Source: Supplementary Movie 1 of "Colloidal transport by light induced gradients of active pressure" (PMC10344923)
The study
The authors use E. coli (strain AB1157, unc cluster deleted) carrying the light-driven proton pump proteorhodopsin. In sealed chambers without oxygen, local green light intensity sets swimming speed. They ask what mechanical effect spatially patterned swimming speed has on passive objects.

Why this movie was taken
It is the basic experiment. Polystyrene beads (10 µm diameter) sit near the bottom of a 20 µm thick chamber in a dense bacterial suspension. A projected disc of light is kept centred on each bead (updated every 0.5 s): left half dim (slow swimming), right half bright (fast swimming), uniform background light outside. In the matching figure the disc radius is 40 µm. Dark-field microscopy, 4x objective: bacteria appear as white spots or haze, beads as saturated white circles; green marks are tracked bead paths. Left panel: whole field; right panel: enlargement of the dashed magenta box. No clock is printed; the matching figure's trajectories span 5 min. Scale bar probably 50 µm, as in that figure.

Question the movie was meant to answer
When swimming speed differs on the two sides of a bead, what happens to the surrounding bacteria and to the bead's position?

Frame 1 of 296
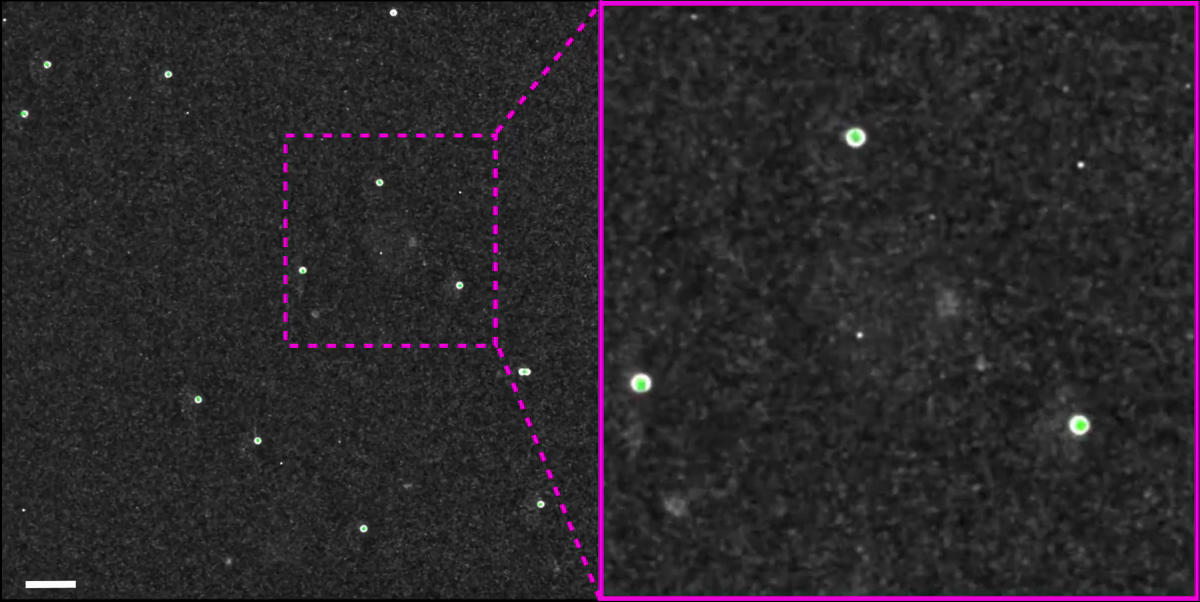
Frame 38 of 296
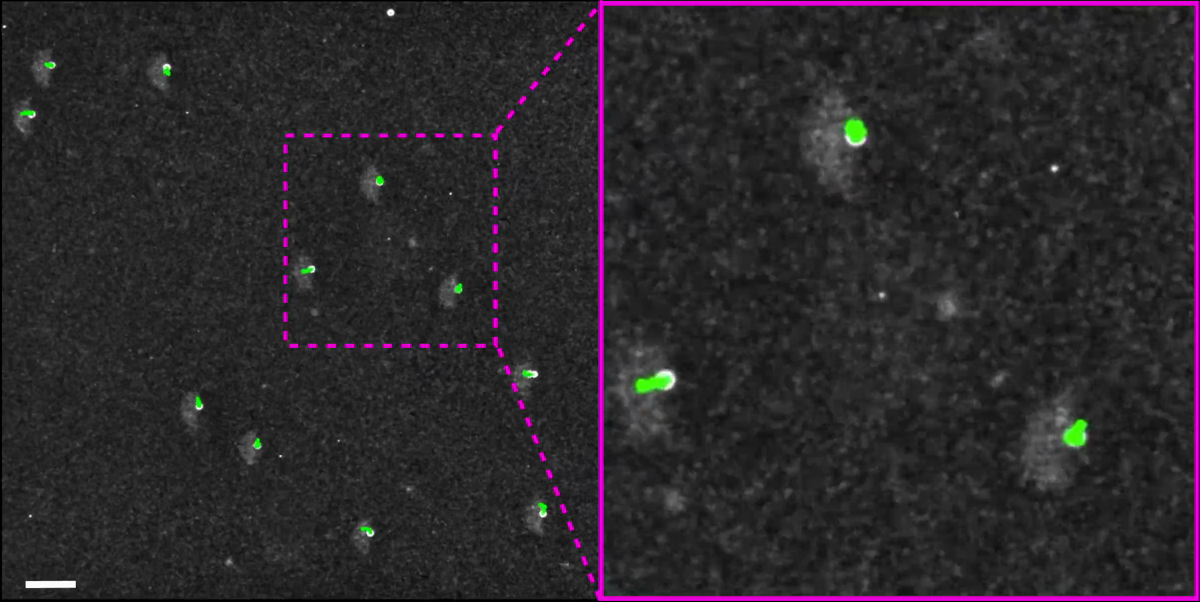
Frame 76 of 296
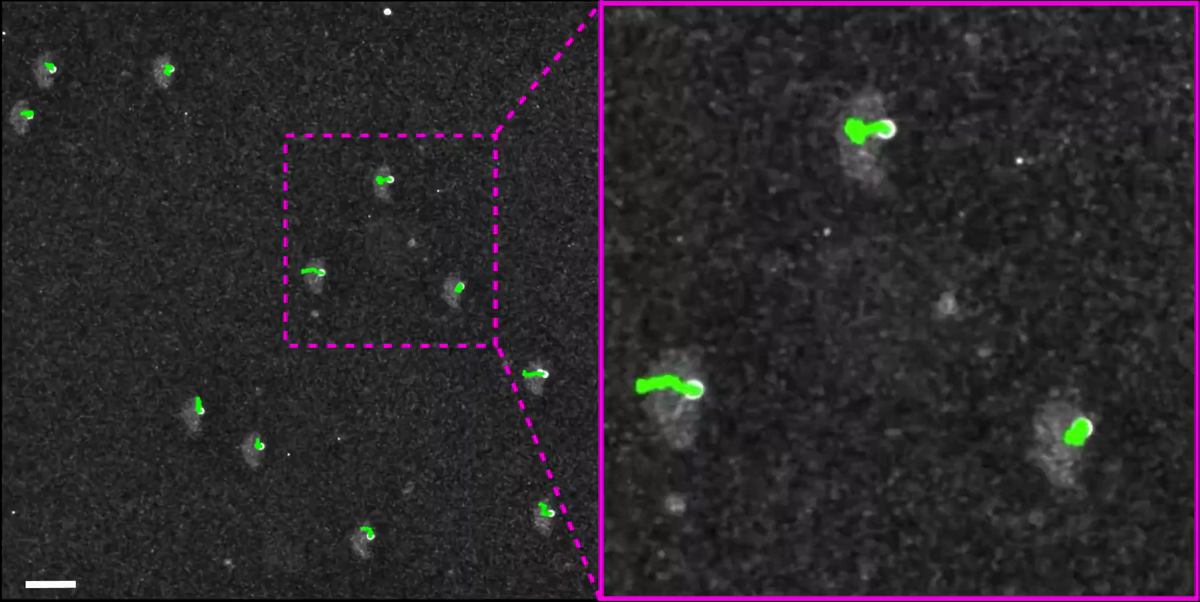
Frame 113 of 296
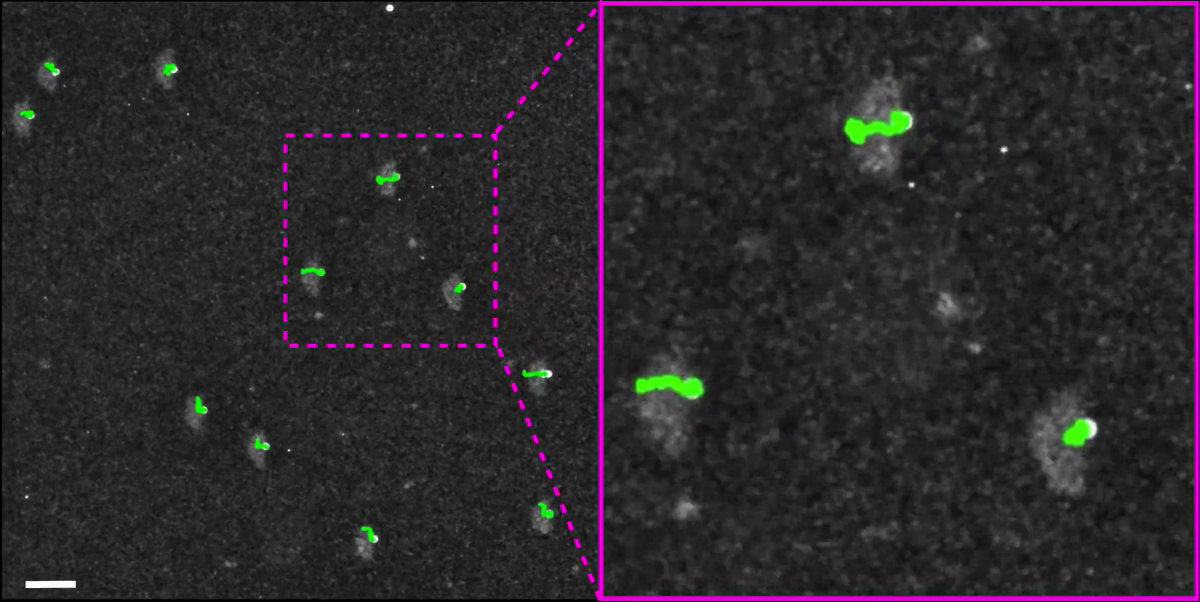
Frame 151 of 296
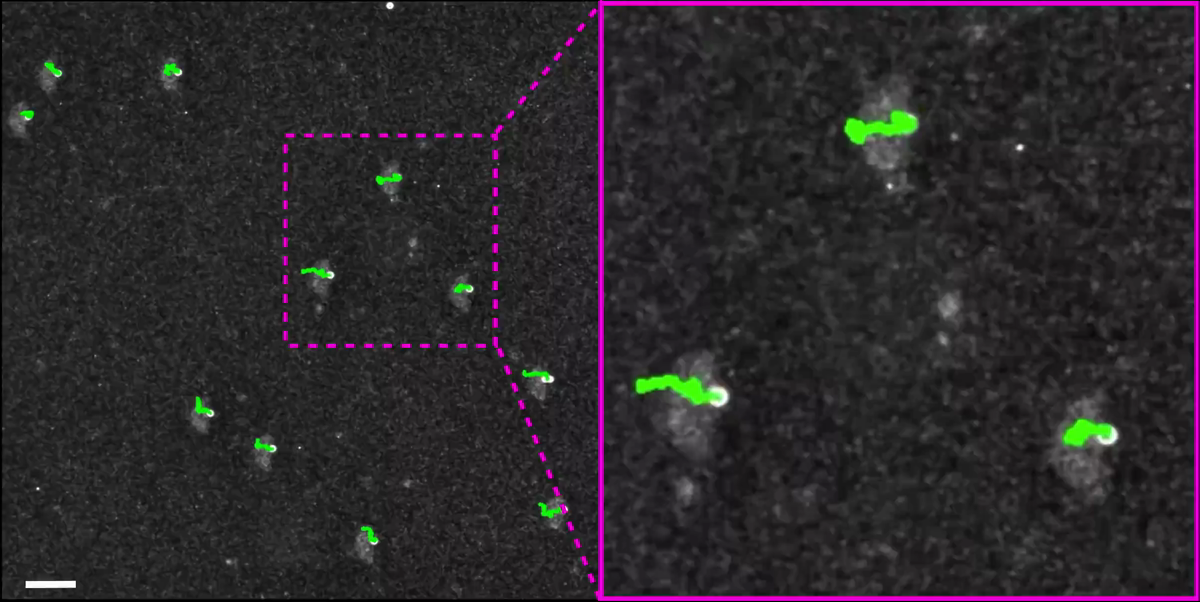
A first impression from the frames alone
Patterned beads slip sideways one way while unpatterned objects drift the other way. Seen: along the slow-fast boundary, every tracked bead ends displaced toward the bottom edge of the field or barely displaced. Objects without a disc go toward the top edge: the untracked bead leaves over the top, the speck near the upper bead, the speck that leaves the clump and the speck on the upper bead's fast side all end nearer the top, and a faint diffuse body between the beads creeps the same way. Earlier notes allowed a weak shared drift to explain the sideways slip. Opposite signs argue against that, so the slip probably depends on the pattern, perhaps on top of a slight opposite background drift. Inference: a pattern-linked sideways force exists in addition to the slow-to-fast push. Few unpatterned objects are available, they may sit at other heights, and speck identity across sampled frames is assumed.

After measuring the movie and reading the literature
Beads slip sideways; light discs sit off-centre
In one movie, 11 of 11 beads pushed by light-driven bacteria also slid sideways the same way, and 11 of 11 light discs sat slightly off-centre in that direction, but the offset did not predict how far each bead slid and loose specks showed no clear opposite drift, so the cause is open and a set-up effect is likelier than a new force.

Bacteria crowd into the dim half of a light disc that follows each bead, and beads are pushed toward the bright half. The first reader saw beads also slip along the dim-bright boundary and thought objects without a disc drift the opposite way. The tests that would settle the cause, reversing the pattern, re-centring the discs, or filming disc-free beads, are not in any movie.

The slip is real. Eleven of 11 patterned beads end nearer the bottom edge, on average 13.8 +/- 3.2 px while advancing 33.3 +/- 3.1 px (p = 0.0016). Three moved only 2 to 5 px, and early on just 7 of 11 had gone down. A stuck speck seen in all 296 frames barely moved, so the stage did not drift.

The opposite drift is not established. The single disc-free bead rises, but one bead is not decisive (p = 0.06). Of 55 specks far from discs, 25 go up and 17 down, with net motion between -7.6 and +3.1 px. Specks do not share the beads' slip, yet they may be smaller, stuck, or at another height.

One new fact is shown: the discs are off-centre. For 11 of 11 beads the fitted disc centre lies below the bead, by 3.6 +/- 0.5 px, about a fifth of the radius, and this already holds early in the movie. The offset grows down the field, as imperfect camera-projector alignment would give.

Whether the offset causes the slip is untested directly, and the available evidence is mixed. Same direction and early presence speak for it. Against it, beads with larger early offsets did not slip more (r = -0.05), and after removing field position the relation was negative (r = -0.66, p = 0.037). The published pressure maps also suggest little push, or a push the other way. I therefore lowered misalignment to about 30%, level with a drift shared by beads lying on the bottom, which the field-position trend and the rising top bead would fit. Swimming handedness, known to turn symmetric discs, stays possible at about 12%.

The paper's Fig. 1 displays the descending tracks and low-hanging clouds without comment. Its other figures and supplement concern motion across the boundary, apart from a y-drift inset for smooth gradients that is near zero. The simulation movies show no consistent sideways sign. I class this as probably a set-up effect, cause undetermined, useful mainly as a caution about alignment.

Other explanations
1) Drift shared by bottom-lying 10 um beads (slight tilt, slow or position-dependent bottom flow), about 30%. For: slip tends to grow down the field (r = 0.55, p = 0.079; stronger after removing early offset, r = 0.78), and the untracked bead at the very top moves up, fitting a field-dependent drift; no pre-pattern frames exist. Against: 55 far specks do not share it, nor does the one untracked bead; Supp. Fig. 2 y drift is near 0 in smooth gradients, another sample.
2) Handed swimming of near-surface E. coli giving a force perpendicular to the speed step, about 12%. For: E. coli chirality turns symmetric discs; one sign in 11/11. Against: no reversal; slip varies about 18-fold between beads under nominally the same pattern; the fitted disc offset depends on field position, so it is not itself a sign of chirality.
3) Chance wandering, about 5%: accounts for the scatter and perhaps the untracked bead, not 11/11 (p = 0.001).
4) Stage drift: excluded by the stuck speck.
5) Tilted boundary: 1.2 deg would give about 1 px of 13.8 (inference).
Remainder: unknown or mixed.

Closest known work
PMC10344923 (source, opened): same beads and tracks; reports drift across the speed step. Left as new: the sideways component (11/11) and the disc offset (11/11), neither explained. PMC13086583 (opened, passages only): E. coli swimming handedness rotates symmetric discs; a handed effect on a symmetric object, but rotation, no speed step, no sideways translation. PMC4726254 (abstract only): simulated large passive particle among chiral active particles in an asymmetric channel; same symmetry idea, no light step. PMC5691086 (abstract only): odd viscosity, flow perpendicular to pressure; theory. PMC9117307 (abstract only): optical feedback loop rectifying light-driven E. coli; no beads.

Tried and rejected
Two bead trackers locked onto the green overlay or the cloud; a white-centroid version lost three beads. Cloud centroids of B1 and B3 were contaminated by neighbours and replaced by geometric fits. Shared timing of sideways steps: none. Speck drift changing down the field: none (rho -0.13, p = 0.34). Early offset predicting slip: no, r = -0.05. Uneven packing of the slow half: none. Literature searches: checks.

